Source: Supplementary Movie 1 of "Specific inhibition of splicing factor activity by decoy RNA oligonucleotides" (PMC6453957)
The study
The authors design short single-stranded, 2'-O-methyl-modified RNAs made of repeats of the motif a splicing factor recognises, introduce them into cultured cells with a lipid reagent (Lipofectamine 2000), and test what they do to that factor's activity.

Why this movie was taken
It is part of following the decoy against RBFOX1/2 (RBFOXi), labelled with the dye Cy5, after transfection into live cells, apparently U87MG human glioblastoma cells. Dextran was added, apparently to mark endosomes. The colours are not explained: red is probably Cy5-RBFOXi, green dextran and blue a nuclear stain, but this is inferred. Single merged view, 26 frames. The description gives 19.5 h post transfection, probably the end point, with a gap between 12.5 and 15 h because focus was lost. The start time and frame interval are not stated; no clock or scale bar is visible in the frames supplied.

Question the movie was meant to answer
Where in the cells is the labelled oligonucleotide over time, and how does its position relate to that of the dextran?

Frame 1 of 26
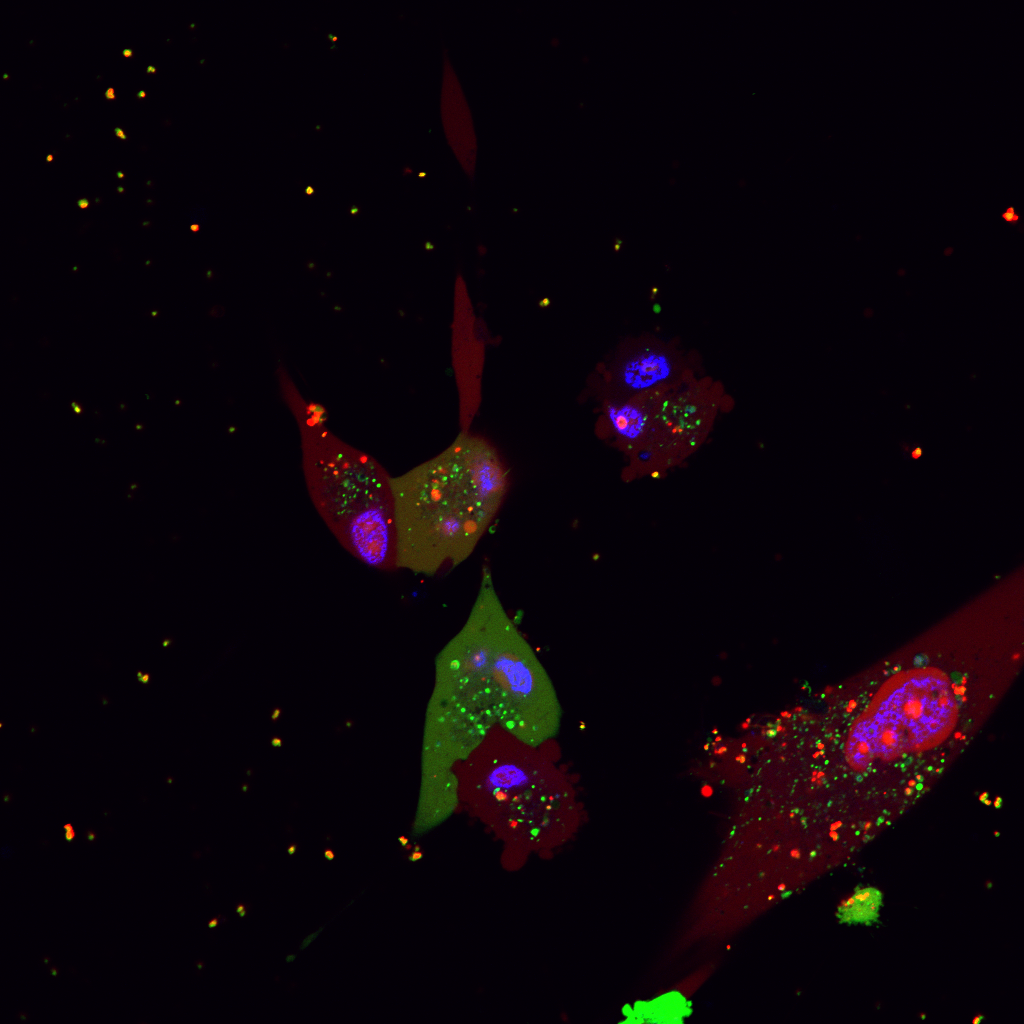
RBFOX proteins bind UGCAUG-type motifs in pre-mRNA and steer splicing in the nucleus, so a decoy carrying that motif must be endocytosed, escape the endosome and enter the nucleus. Cationic lipid-RNA complexes are normally internalised into vesicles, and only a fraction gets out, while dextran, taken up with fluid, usually stays inside. Released oligonucleotides generally reach nuclei quickly. Assuming the inferred channel identities, the movie tests where each cargo goes.

Delivery is already well under way. Complexes remain outside the cells, as scattered particles carrying both Cy5 and dextran signal. Inside, many vesicles hold mainly dextran, others mainly Cy5 and some both, so the cargoes only partly share compartments. Most cells also show diffuse cytoplasmic Cy5, implying that some oligonucleotide has escaped. The large spread cell has strong Cy5 around and within its nucleus, concentrated in rounded bodies, possibly nucleoli; nuclear signal varies among its neighbours.

Two cells differ: dextran fills their cytoplasm as well as their vesicles, probably through endosomal rupture or a damaged plasma membrane. Several cells have blebbed edges and some contain a second or fragmented nucleus, perhaps reflecting transfection stress. Cy5 reports the dye, so intact decoy and RBFOX binding remain unproven.

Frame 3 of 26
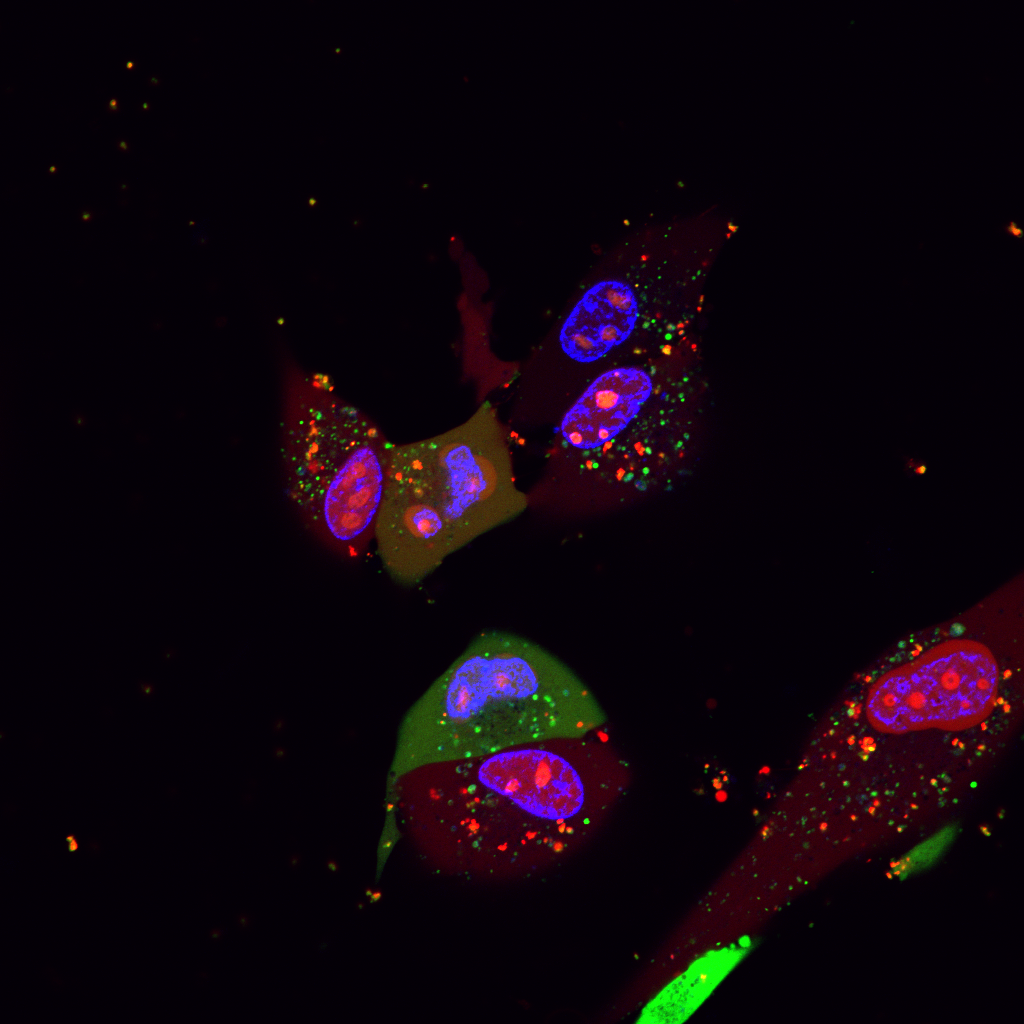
The cells are re-spreading after an early stress. The blebbed pair flattens into two separate smooth-edged cells, and the blebbed cell beside the dextran-filled one spreads too, so their blebs were reversible, not the start of death. Two companion recordings also open with blebbed cells that soon smooth out, and the ragged dextran-bright bodies near the large cell smooth out here, so a shared handling stress is likelier than recent division of the pair.

Nuclear profiles grow two- to fivefold, even in the leftmost cell, which was not blebbed, while about half of the extracellular particles leave focus. The optical section has probably risen into the nuclei. Nuclear Cy5 gains a third at most, and the lower paired nucleus already held a bright, probably nucleolar body. The fuller nuclear pattern is thus largely revealed, with new import unproven.

Elsewhere dextran stays mainly in vesicles. The two cells with cytosolic dextran keep it while changing shape, arguing against a persistently open plasma membrane. Their nuclei hold as much dextran as their cytoplasm, so freed dextran can enter nuclei; its absence from other nuclei supports vesicular confinement.

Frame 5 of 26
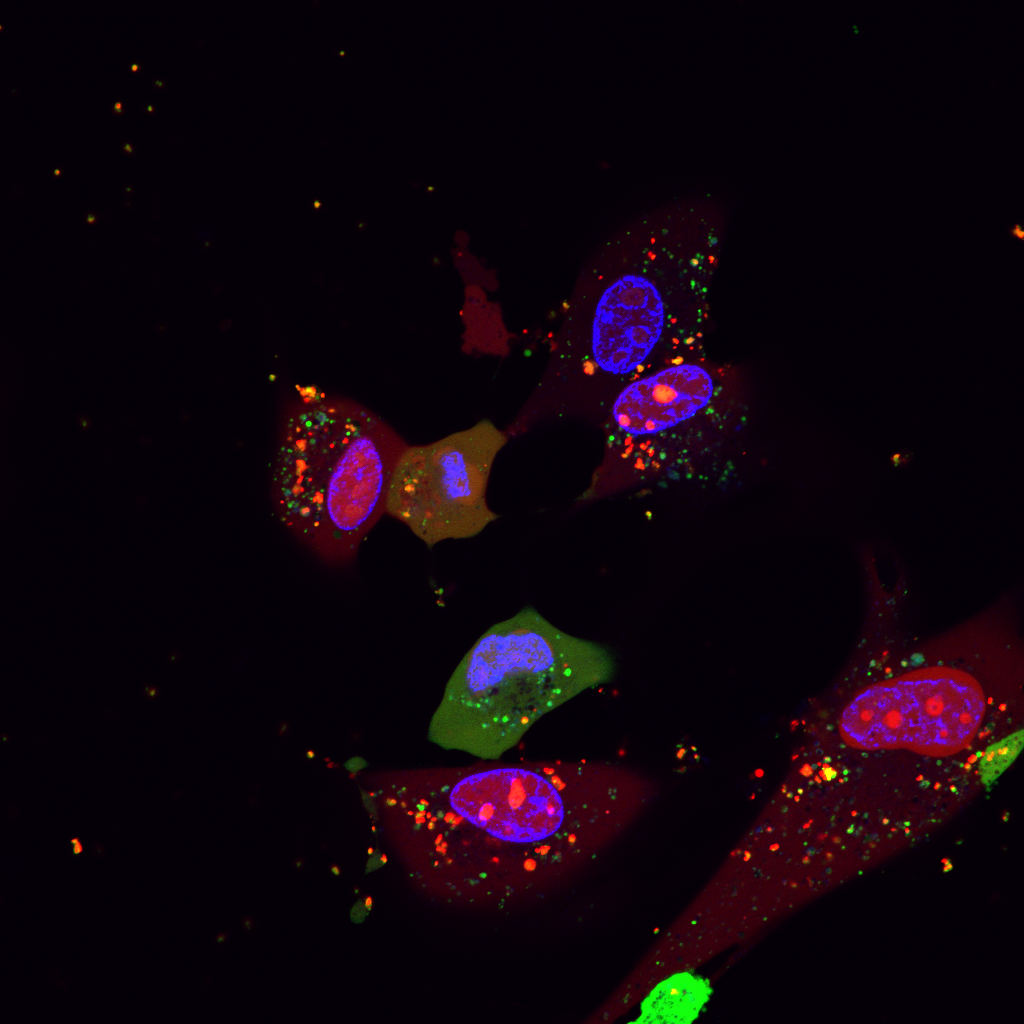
The cells are migrating and breaking contacts while nuclear Cy5 takes different courses in neighbouring cells. The two cells with cytosolic dextran pull back from their neighbours. One opens a gap toward the pair, and the other withdraws its tail, leaving dextran-filled fragments, probably torn, resealed cytoplasm. Both still hold diffuse dextran, so their membranes have probably stayed sealed. The cell below spreads beside the gap, so the retraction is not culture-wide.

Cy5 fades stepwise from the nucleolar bodies of the pair's upper cell and the cell with the torn tail. In the leftmost cell these bodies blend into a still Cy5-rich nucleoplasm, suggesting redistribution. The pair's lower cell, the spreading cell and the large cell keep compact bright bodies. Nucleolar retention, suggested earlier, is thus not uniform or necessarily lasting, though nuclei shifting through the focal plane could contribute; that may also explain the vanished small nucleus. Elsewhere dextran stays vesicular, so nuclear Cy5 does not require wholesale endosomal leakage of dextran.

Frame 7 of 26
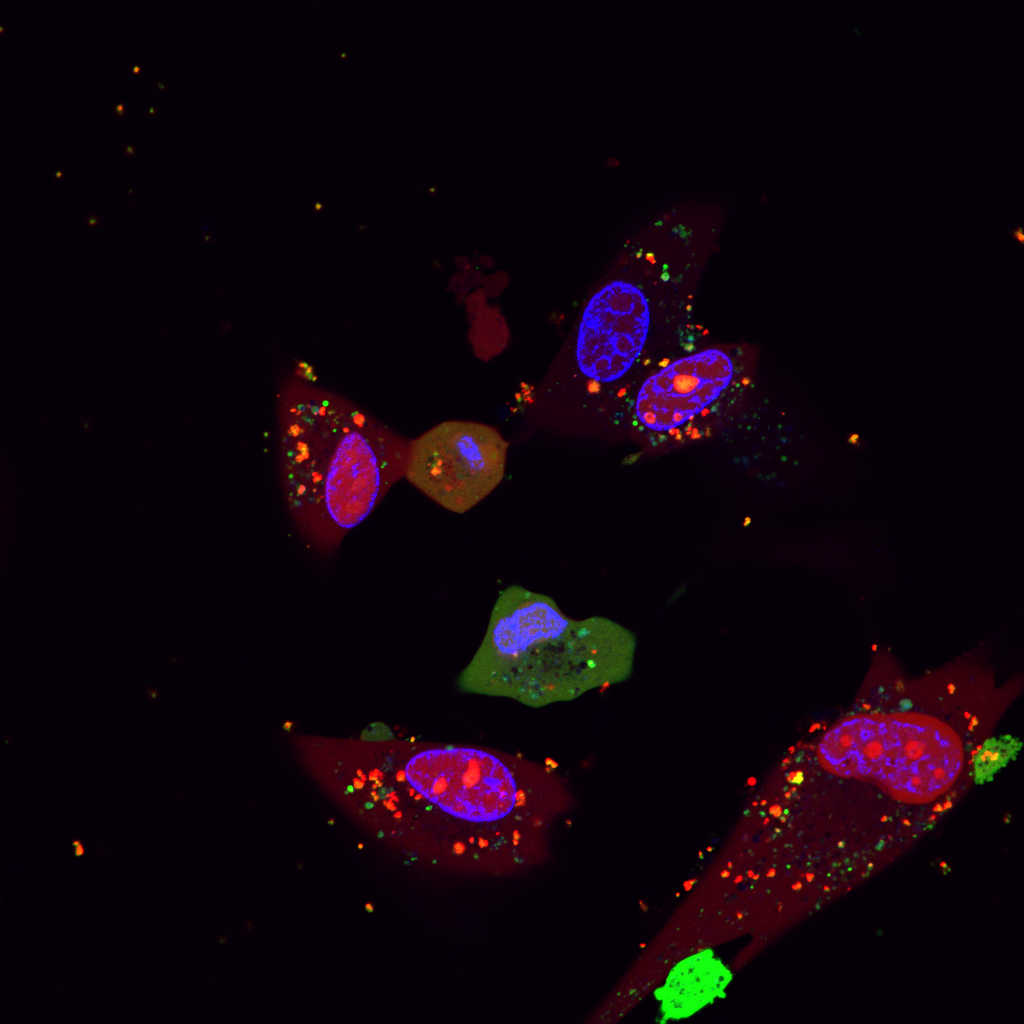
The cells holding cytosolic dextran keep contracting, while nuclear Cy5 patterns in their neighbours largely hold. The one beside the leftmost cell rounds up, and its compact chromatin shrinks to a rod. This could be condensation in a stressed cell, mitosis, or a nucleus lifted from the focal plane. The other extends a thin process and then loses it, leaving a faint dextran remnant, which supports the earlier tearing idea. It still keeps its dextran.

The cell below moves toward the old tail fragments and narrows behind. One fragment rests on its edge without visible dextran spreading into its cytoplasm, so they have not evidently fused.

The dextran-bright bodies by the large cell become bumpy and pitted again, so their smoothing was not lasting recovery; they may be degenerating.

Nucleolar Cy5 persists in the migrating, large and lower paired cells, even as the large nucleus becomes indented. The leftmost nucleus remains diffusely Cy5-rich and the upper paired one Cy5-poor, suggesting lasting cell-to-cell differences in delivery or retention.

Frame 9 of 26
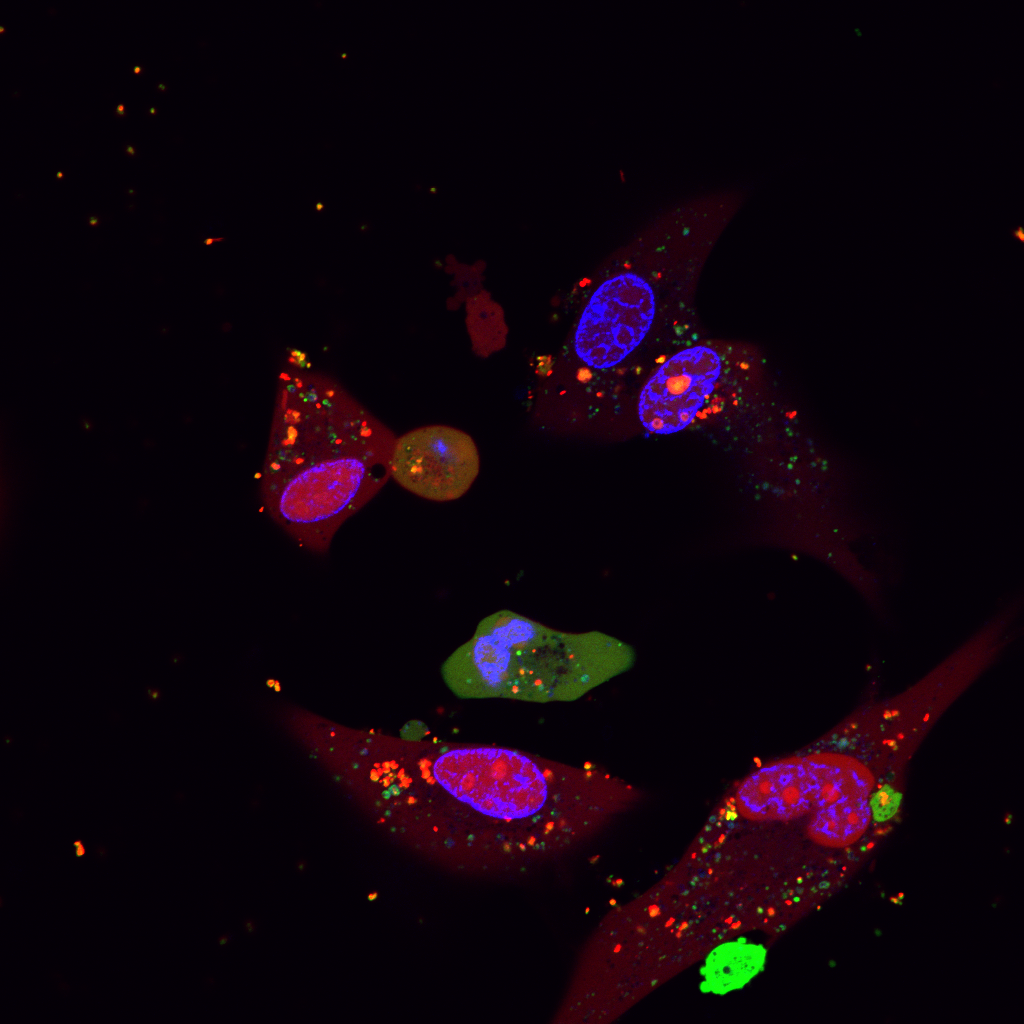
Cy5 in the migrating cell's nucleus is redistributing: its bright, probably nucleolar bodies stay compact at first, then dim as the surrounding nucleoplasm brightens. The leftmost cell went through a similar change earlier, so nucleolar accumulation may be a reversible state for released oligonucleotide, or for free dye. A shift in focus could contribute. The lower paired and large cells keep their bright bodies.

The large cell draws in its broad upper edge to form a narrow process as its nucleus bends into a kidney shape, probably under cytoskeletal force. The small dextran-bright body beside the nucleus travels with it, suggesting attachment or engulfment; the other becomes smoother and blebbed. The lower paired cell extends a thin lamella, and vesicles spread into it.

The dextran-filled cell beside the leftmost cell rounds fully and its chromatin shrinks to a faint spot, with no visible division. The other's nucleus becomes bent. Both retain cytosolic dextran, while the remaining cells keep theirs mainly vesicular, so nuclear Cy5 changes without wholesale dextran release.

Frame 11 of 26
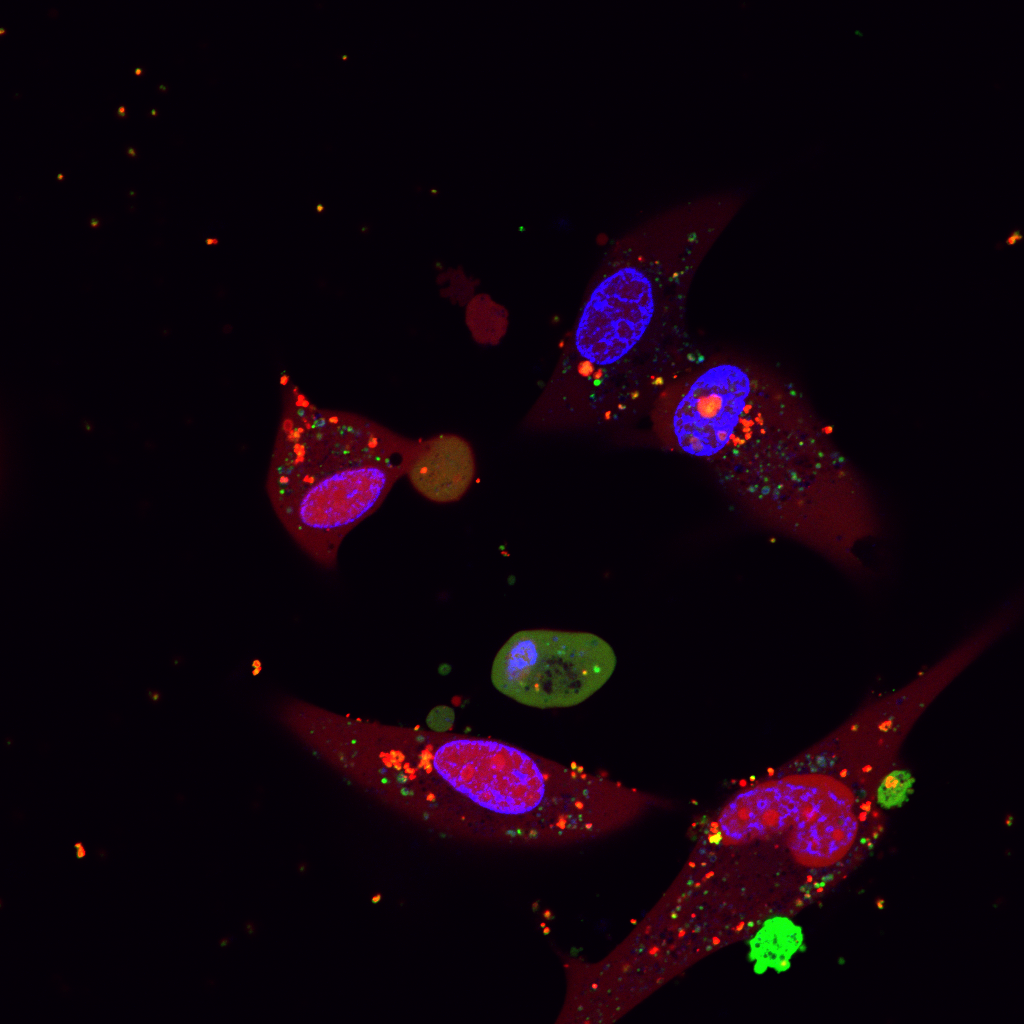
The two cells with cytosolic dextran are now both rounding. The one above the migrating cell loses its pointed ends, and its bent nucleus shrinks to a small oval. In the other, already spherical, the last chromatin spot disappears. Lost adhesion and contraction probably drive this; early death or mitosis remains possible, and a rounding cell may lift its nucleus out of focus. Both still retain dextran, so their membranes have not evidently ruptured. Relative to that dextran, their cytosolic Cy5 has risen by about a third and a fifth since frame 3, suggesting that oligonucleotide, or its dye, is still leaving vesicles.

The lower paired cell pours thicker cytoplasm and vesicles into its thin lamella, and its nucleus turns and follows. Its nucleoplasm has lost about a quarter of its Cy5 since frame 8 as its chromatin stain brightens, while the nucleoli stay bright. Chromatin compaction or a different nuclear section could explain this. The migrating cell elongates and its nucleolar bodies dim further into a Cy5-rich nucleoplasm.

The small dextran-bright body stays at the large cell's edge as the nucleus moves away, favouring surface attachment over engulfment. Elsewhere, dextran remains mainly vesicular.

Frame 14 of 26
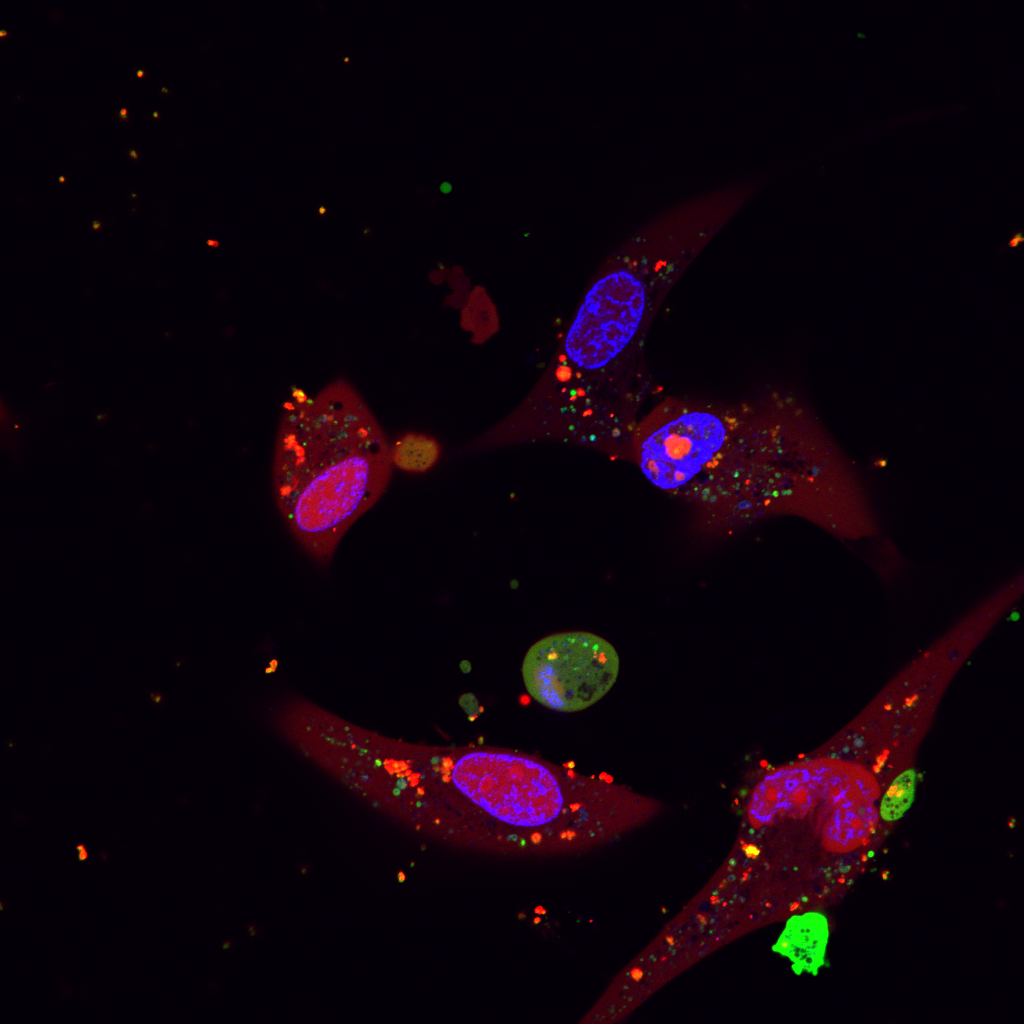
The dextran-filled cell above the migrating cell still has its nucleus. Its chromatin almost fades out, then returns as a larger, crescent-like mass at the cell's edge, so the shrinkage noted earlier was at least partly a change of focal plane. The cell keeps rounding around dark vacuoles and holds its cytosolic dextran. Its spherical counterpart, still touching the leftmost cell, steadily shrinks in cross-section without losing brightness. It may be condensing or lifting away from the focal plane; no release of its contents is evident.

The large cell's nucleus folds into a horseshoe with streaks converging on its hollow, which fits cytoskeletal force focused there, perhaps near the centrosome. The pair's lower nucleus slides to the end of its cell opposite the former lamella, drawing farther from its partner's nucleus. It keeps bright nucleolar Cy5, and the Cy5 vesicles clustered beside it become sparser, by dispersal or defocus. The migrating and leftmost nuclei remain diffusely Cy5-rich and the upper paired one Cy5-poor, so these differences outlast cell movement, while their dextran stays mainly vesicular.

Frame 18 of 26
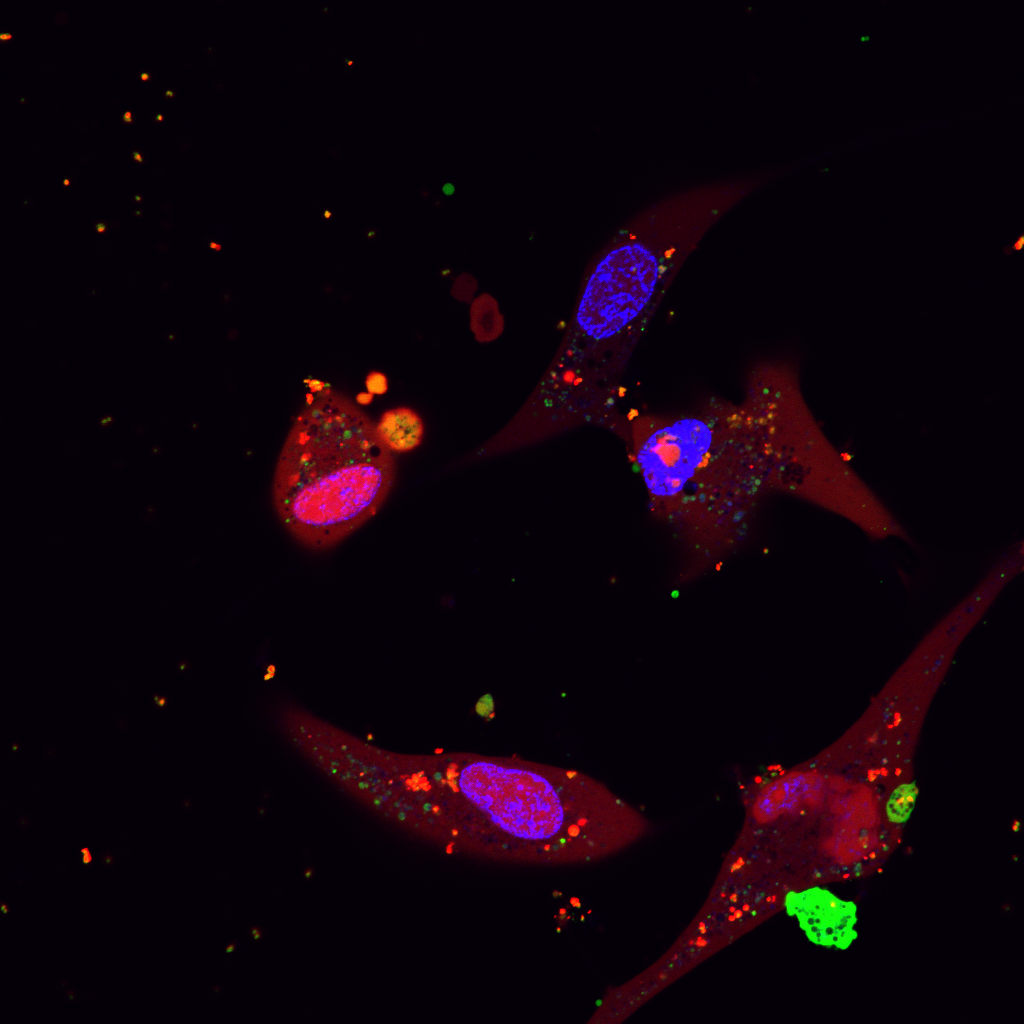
The dextran-filled cell above the migrating cell has probably lost its last attachment and floated away. It vanishes in one step while its neighbours and the extracellular particles stay in focus, leaving the old tail fragment and a very faint, ring-like residue. A cell that apparently lyses in a companion recording leaves its dextran vesicles and a nuclear remnant; neither is clear here. Lysis is therefore less likely but not excluded, and if the unplaced imaging gap falls here the loss could have been slow.

Its counterpart beside the leftmost cell shrinks out of view, then a small body appears, followed by two more. The largest is round, vesicle-filled and brighter for both Cy5 and dextran. This fits apoptotic fragmentation, but a rounded, blebbing cell coming back into the focal plane could look the same.

The leftmost cell retracts its lower tip. Its nuclear Cy5 rises by about 30% while its cytoplasm also brightens, which fits compaction, continued release with import, or both. The lower paired cell narrows into a stout arm as its nucleus becomes shallowly lobed, yet keeps its nucleolar Cy5, and its partner stays Cy5-poor. The surviving cells still hold dextran mainly in vesicles.

